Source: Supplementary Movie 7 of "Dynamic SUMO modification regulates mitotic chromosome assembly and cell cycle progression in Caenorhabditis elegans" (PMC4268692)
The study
The authors follow the small protein modifier SUMO (SMO-1 in worms) during the first embryonic division. They use RNAi to deplete enzymes that attach or remove SUMO, and film live embryos.

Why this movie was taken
Four putative SUMO proteases were depleted one at a time; this is the ulp-4(RNAi) embryo, and a separate movie shows an untreated one. The embryo expresses mCherry-SUMO (the processed, conjugatable form) and GFP-H2B, which marks chromatin. Images were taken every 10 s; 47 frames, so about 7.5 to 8 min. No clock or scale bar is visible in the two frames checked. The caption lists three panels (left mCherry, middle GFP, right merge), but only two greyscale views of the same embryo are visible, in the upper half. Which channel is which is therefore unsure, as is, to some degree, the match of file to caption; the left view may be GFP-H2B and the right mCherry-SUMO.

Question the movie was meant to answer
When ulp-4 is depleted, where is the SUMO signal relative to chromatin, and how does it change over time during division?

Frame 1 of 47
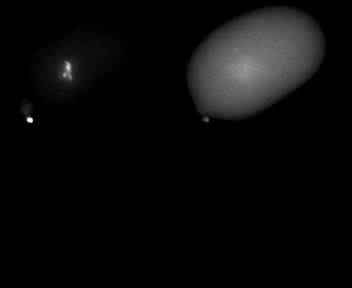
This is a one-cell C. elegans embryo in its first mitosis. Maternal and paternal chromosomes, each holocentric, must condense, attach to one spindle, align and separate. SUMO-conjugating enzymes and E3 ligases attach SMO-1 to target proteins, and ULP proteases take it off, so the signal on chromosomes reflects a balance of the two. With ulp-4 depleted, the test is whether SUMO conjugates persist or spread where they would normally be removed. The tagged SUMO reports free and conjugated forms together, so a local rise suggests conjugation but does not prove it.

The embryo is probably in prometaphase: the chromosomes are condensed into a few uneven clumps near the cell centre, not yet a straight plate, and no nuclear outline remains. The view with compact chromatin fits GFP-H2B, and the one filling the cytoplasm fits mCherry-SUMO, though the channels are not labelled. Polar body chromatin, one compact bright spot and one dim one, sits at one end, most likely the anterior.

SUMO is mostly cytoplasmic, with a faint, blurred enrichment around the chromosomes that does not trace their shape. It is probably what remains of the pronuclear SUMO pool, still dispersing after the envelopes open. In the same paper's ubc-9(RNAi) embryo (Supplementary Movie 3), where conjugation should fail, the bright pronuclei leave just such a haze, so it need not be conjugates.

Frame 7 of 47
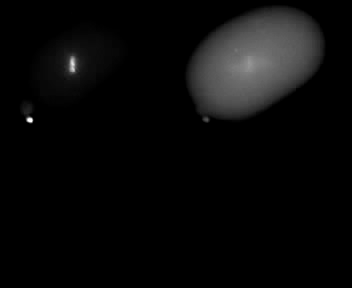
The chromosomes congress to the spindle equator, so the embryo goes from prometaphase to metaphase in about a minute. The scattered chromatin clumps shift around one another for roughly 20 s, merge into a bent bar, then straighten into a compact plate. Microtubules attached along these holocentric chromosomes, with chromokinesins, probably drive this by balancing forces from both poles. Sister chromatids have not separated, and alignment appears to succeed despite ulp-4 depletion.

As the plate forms, SUMO begins to concentrate on it. A faint line is first hinted at about 20 s ago and is now clear, matching the plate's position and orientation within a remaining spindle-region haze. This favours SUMO conjugates on or between the chromosomes, probably made by the E3 ligase GEI-17, over embryo thickness alone. GFP bleed-through is possible but less likely, since similarly bright chromatin gave no matching outline earlier. Most SUMO stays cytoplasmic. The ulp-4 test comes at anaphase, when these conjugates would be removed or persist.

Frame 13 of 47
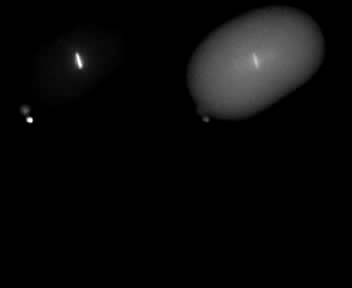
The spindle holds the chromosomes in metaphase for the whole minute, packing them into a thinner, straighter plate with no sister separation. The plate also turns from about 60° to about 77° to the embryo's long axis and drifts about 2.5 µm away from the polar-body end, from slightly off-centre to about mid-embryo. The spindle is therefore probably rotating onto the long axis and starting its posterior shift; in other C. elegans work, cortical dynein anchored by Gα, GPR-1/2 and LIN-5 provides this pull (PMC5053539).

SUMO builds up on the plate, from a weak line to a distinct bar that tilts and moves with the chromatin. Its signal above the surroundings grows about 2.5-fold while GFP-H2B grows by only a third, so neither compaction nor histone bleed-through can account for it. Continued conjugation on or between the chromosomes explains it better: in the paper's ubc-9(RNAi) embryo a metaphase plate forms with no SUMO line on it. An untreated embryo (Supplementary Movie 6) builds its SUMO plate in the same way, so this step does not yet depend visibly on ULP-4.

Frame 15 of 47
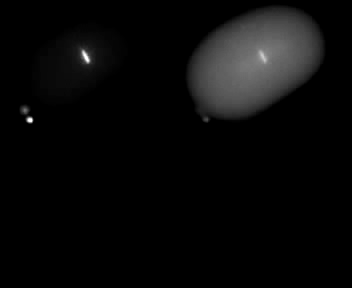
The spindle carries the metaphase plate farther from the polar-body end, so the plate now lies just past mid-embryo, on the presumed posterior side. If the embryo is about 50 µm long, the plate moved nearly 3 µm in 20 s, with about 2 µm of the shift and all of its net turning in the last 10 s. The plate is now within about 5° of square to the long axis. Stronger net pull from posterior cortical dynein fits both movements, but the poles are unlabelled, so this is inferred.

The plate also shortens slightly, through tighter packing or out-of-plane tilt. Sister chromatids remain together, so anaphase has not visibly begun.

SUMO rises again on the plate, by roughly a quarter to a third in the last 10 s, while GFP-H2B rises by less than a tenth. Conjugates are therefore still accumulating just before anaphase rather than merely being held. Sharper focus may add to one frame's rise, but the smaller histone change makes it an incomplete explanation. An untreated embryo also has its strongest plate signal at this point, so no effect of ulp-4 depletion shows yet.

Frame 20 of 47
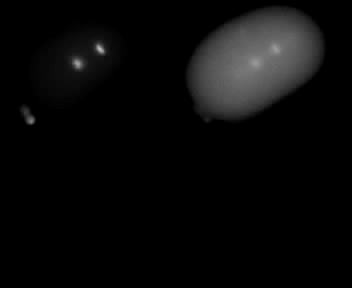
The embryo enters anaphase: cohesin is presumably cleaved by separase, and the sister chromatids part along the whole plate within one 10 s step. The two sets then separate steadily to about 9 µm in 30 s (taking the embryo as 50 µm), with no obvious chromatin bridge, so depleting ulp-4 does not visibly block segregation here. The posterior set travels farther, and the pair shifts and tilts back and forth by a few micrometres between frames. This fits spindle rocking driven by cortical dynein, though 10 s sampling may miss part of the swing.

SUMO stays with both chromatid sets as weaker, blurred spots, and no distinct band appears at the midzone. GFP-H2B dims too, as chromatin divides and shifts in focus, but relative to histone, SUMO still has about 70% of its late-metaphase level. That ratio is several times what the condensed chromosomes had in prometaphase, so this is real SUMO and not histone bleed-through. In untreated embryos (Supplementary Movies 2 and 6) the same ratio falls to about a fifth within 30 to 40 s of separation. Retention here therefore fits slower removal of conjugates without ULP-4, judged from one embryo per condition.

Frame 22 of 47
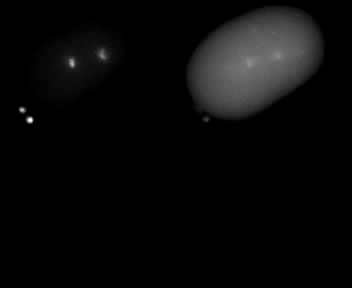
The spindle continues anaphase while swinging across the embryo. The chromatid sets move from roughly 9 to 11 µm apart (taking the embryo as 50 µm), mostly in the first 10 s, and the line joining them turns slightly one way, then about 25° back. The posterior set makes the larger sideways move, about 3 µm in the last 10 s. This strengthens the case for spindle rocking, which in other C. elegans work is widest at the posterior pole and depends on cortical pulling (PMC5053539). The posterior chromatin now looks bent and dimmer, perhaps because it tilts out of focus. No furrow is visible.

SUMO still marks both sets. It looks fainter in the last frame, but GFP-H2B dips with it, so focus or fast movement explains that dip better than new deconjugation. When the histone signal is sharp, 10 s earlier, SUMO on chromatin is about half its metaphase level, so some removal or release has occurred since the plate. In untreated embryos of the same paper it is down to about a fifth by this stage. In Supplementary Movie 6 SUMO also marks the spindle midzone by now, whereas here there is at most a faint streak between the sets.

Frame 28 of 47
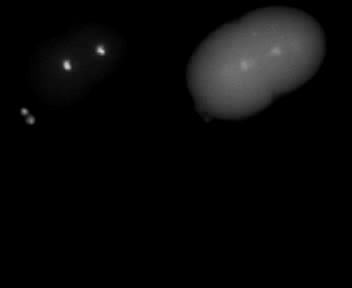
The embryo moves from late anaphase into cytokinesis. Over the minute the chromatin sets part from roughly 11 to 12.7 µm (taking the embryo as 50 µm), mostly in the first 30 s, as spindle elongation levels off. Rocking continues with smaller swings after an initial 20° turn, so cortical pulling is probably weakening. From about 30 s the cortex indents between the sets, earlier and deeper on one side. RhoA-driven actomyosin, positioned by midzone and astral microtubules, would explain this furrow. Chromatin stays compact, with no obvious bridge.

SUMO stays on both sets through furrow onset, blurred and extending slightly beyond the chromatin, and recovers with the posterior GFP-H2B in the first 10 s. Its level relative to histone then holds almost steady, at about half that of metaphase. A faint SUMO streak briefly links the sets without matching histone signal, then sinks close to background. In untreated embryos at furrow onset the pattern is reversed: chromatin SUMO is weaker and, in Supplementary Movies 6 and 8, a clear bar lies on the midzone. Without ULP-4, SUMO thus seems to stay on chromatin instead of shifting to the midzone. Other work reports that Aurora B (AIR-2) also needs ULP-4 for this move (PMC5222697).

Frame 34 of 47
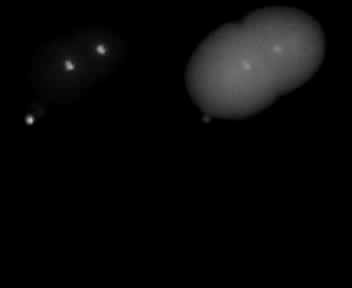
The embryo finishes spindle elongation and moves further into cytokinesis. The chromatin sets stay about 12 to 13 µm apart (taking the embryo as 50 µm) and hold nearly the same angle after the first 10 s, so rocking has largely stopped, probably because cortical pulling falls as mitotic kinase activity drops. The furrow now cuts in from both sides: the late side sharpens into a notch, aligned with the midpoint between the sets. The outline is dented by only 1 to 1.5 µm per side, but a blurred cytoplasmic signal would hide a thin membrane growing farther in.

In the last 20 s GFP-H2B dims and spreads, most clearly in the anterior set, which looks lobed. Early decondensation at telophase would explain this, but so would tilt or focus, and neither set yet forms a round nucleus.

SUMO remains on both sets, and the haze beside them shrinks, so it follows the chromatin more closely. It does not dim in step with the histone signal, as bleed-through would. The sets are now about 170 s past separation with no SUMO rise. In the paper's untreated embryos, SUMO is already climbing in the daughters by about 90 to 110 s, so nuclear re-formation is probably late as well. No midzone streak is distinct here.

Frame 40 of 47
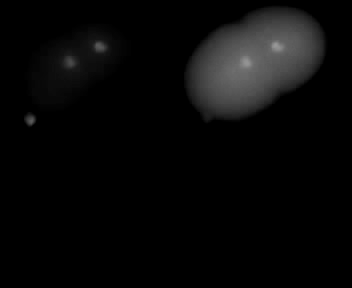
The embryo is leaving mitosis: both chromatin sets decondense and probably start rebuilding nuclei. Over the minute the lobed anterior set rounds into a broader, softer patch, and the posterior set follows less markedly, which strengthens the decondensation reading. GFP-H2B dims as chromatin spreads, but the polar body dims too, so bleaching or focus contributes. The sets stay about 12 µm apart; the furrow persists on both sides with little deepening of its outline, which does not show how far the membrane has closed.

SUMO does the opposite of the histone signal, brightening on both sets, slowly at first and clearly in the last 20 to 30 s, which bleed-through cannot produce. Reforming envelopes with active pores could import free SUMO and its conjugating enzyme, UBC-9, while conjugates made earlier remain or new ones form; the tag cannot separate these. Untreated daughter nuclei also accumulate SUMO, so the rise itself is normal. Its timing probably is not: it becomes clear only about 200 to 230 s after the sisters parted, against about 100 s in the paper's untreated embryos. Slower exit from mitosis or delayed envelope rebuilding without ULP-4 could cause this, but a single, possibly stressed embryo cannot settle it.

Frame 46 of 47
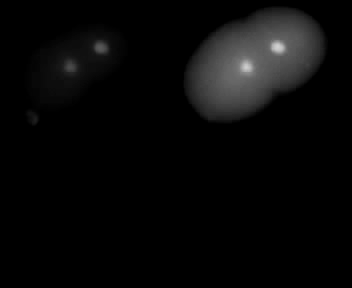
The daughter nuclei are probably re-forming and concentrating SUMO. Over the minute SUMO rises strongly in both, ending far above the cytoplasm, while GFP-H2B shows no comparable rise, so histone bleed-through cannot explain it. The posterior patch loses its lobes and fills into a smooth oval in both channels, and the anterior one rounds up. This fits sealed envelopes importing SUMO and UBC-9, with new conjugation helping to retain it; cytoplasmic SUMO falls slightly at most. The anterior nucleus dips in both channels midway and recovers, most likely from focus.

The nuclei stay about 12 µm apart (taking the embryo as 50 µm), with a small anterior drift of the anterior one. The furrow's outline barely deepens, and no boundary is visible between the cells, though no membrane is labelled. An untreated embryo's outline is dented just as little at the same time after separation, so this does not point to failed cleavage.

Without ULP-4, then, SUMO stays with chromatin through segregation and into nuclear re-formation. In untreated embryos most of it leaves the chromosomes in early anaphase and returns later as the nuclei refill, so the near-continuous signal here is probably the abnormal part.

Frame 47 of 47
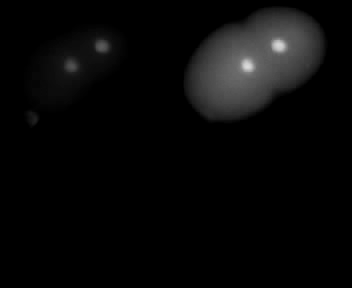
The daughter nuclei keep re-forming and hold their concentrated SUMO, with only a small change in these last 10 s. The anterior nucleus fills out in the SUMO view, from a patch with a bright centre to a more even oval like the posterior one, and its GFP-H2B also looks slightly rounder. Continued import through a resealed envelope would explain this, but one step is within the focus flicker seen earlier. Both nuclei shift together by about half a micrometre, too little to interpret.

The furrow lies between the nuclei and marks off a smaller cell at the end away from the polar body. This fits the expected larger anterior AB and smaller posterior P1 cells, and supports the axis I assumed. Whether the membrane has closed cannot be seen here.

The movie ends with SUMO strongly nuclear. Without ULP-4, the embryo still segregates its chromosomes and rebuilds nuclei. Against the paper's untreated embryos, it keeps more SUMO on anaphase chromatin, shows no clear midzone bar and refills its nuclei later. Residual ULP-4 is possible after RNAi, and one embryo per condition is thin evidence.

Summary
Before dividing, the one-cell embryo must align its chromosomes on one spindle, separate the sisters and rebuild two nuclei. SUMO on chromatin reflects the balance of attachment, removal and, after mitosis, probably nuclear import. Over 0–60 s the chromosomes congress from clumps into a metaphase plate, and SUMO, at first only a diffuse haze around them, becomes distinct on the plate and keeps rising until anaphase. By 140 s the plate lies square to the long axis and slightly posterior, probably moved by cortical dynein. Sister chromatids part at about 160 s and are about 11 µm apart by 210 s (assuming a 50 µm embryo), while the spindle rocks. SUMO falls to about half its metaphase level relative to histone, then stays on both sets. A furrow appears at about 240–250 s and leaves a larger anterior part; the movie cannot show whether the membrane closes. From about 330 s the chromatin decondenses. SUMO rises clearly by 390 s and is strongly nuclear at 460 s, while the histone signal shows no comparable rise. Segregation proceeds without an obvious bridge.

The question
The movie answers this with help from the paper's other movies. In this ulp-4(RNAi) embryo, SUMO goes from a diffuse haze (frame 1) to a bar on the plate (frame 15), then to weaker spots that stay on both separating sets (frames 20 to 34), then to strong signal in both re-forming nuclei (frames 40 and 47). Histone bleed-through is not the source: SUMO per unit of histone rises about sixfold from prometaphase to late metaphase. In Supplementary Movies 2 and 6, whose captions name no treatment, the same ratio drops to about a fifth within 30 to 40 s of separation; here about half remains. Movies 6 and 8 also show SUMO on the anaphase midzone, where this embryo has at most a brief faint streak, though Movie 2 shows no clear midzone bar either. So ulp-4 depletion probably keeps SUMO on chromatin when it should leave. The channels are unlabelled, the tag cannot separate free from conjugated SUMO, each condition is one embryo, and depletion is not shown.

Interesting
1. SUMO loss from anaphase chromatin is slowed, not abolished. Another protease, or residual ULP-4, may remove the rest. Other work reports that AIR-2 needs ULP-4 to move from chromatin to the midzone (PMC5222697); in the paper's ulp-4(RNAi) Movie 13, AIR-2 stays on the separating chromatin as well as on midzone fibres. Fairly sure of the retention, unsure of the target. Test: measure SUMO on chromatin in many embryos with an unconjugatable AIR-2, and with ulp-4 and other ulp genes depleted together.

2. Nuclear SUMO returns late, about 200 to 230 s after separation, against about 100 s in untreated embryos, although the furrow appears only slightly later than in those embryos, if at all. Import through new pores probably drives the rise, and persistent chromatin conjugates may delay decondensation or envelope closure. Moderately sure of the delay, unsure of the cause. Test: add a nuclear-envelope marker and an import reporter, in control and depleted embryos filmed side by side.

3. SUMO becomes distinct on chromosomes only as they align, although condensed chromatin was already bright. The same happens in untreated embryos, and the paper's ubc-9(RNAi) embryo forms a plate without it, so it is conjugation that comes late. Quite sure of the timing. It may need a late-arriving enzyme or substrate. Test: block alignment and measure the SUMO-to-histone ratio, with and without GEI-17.

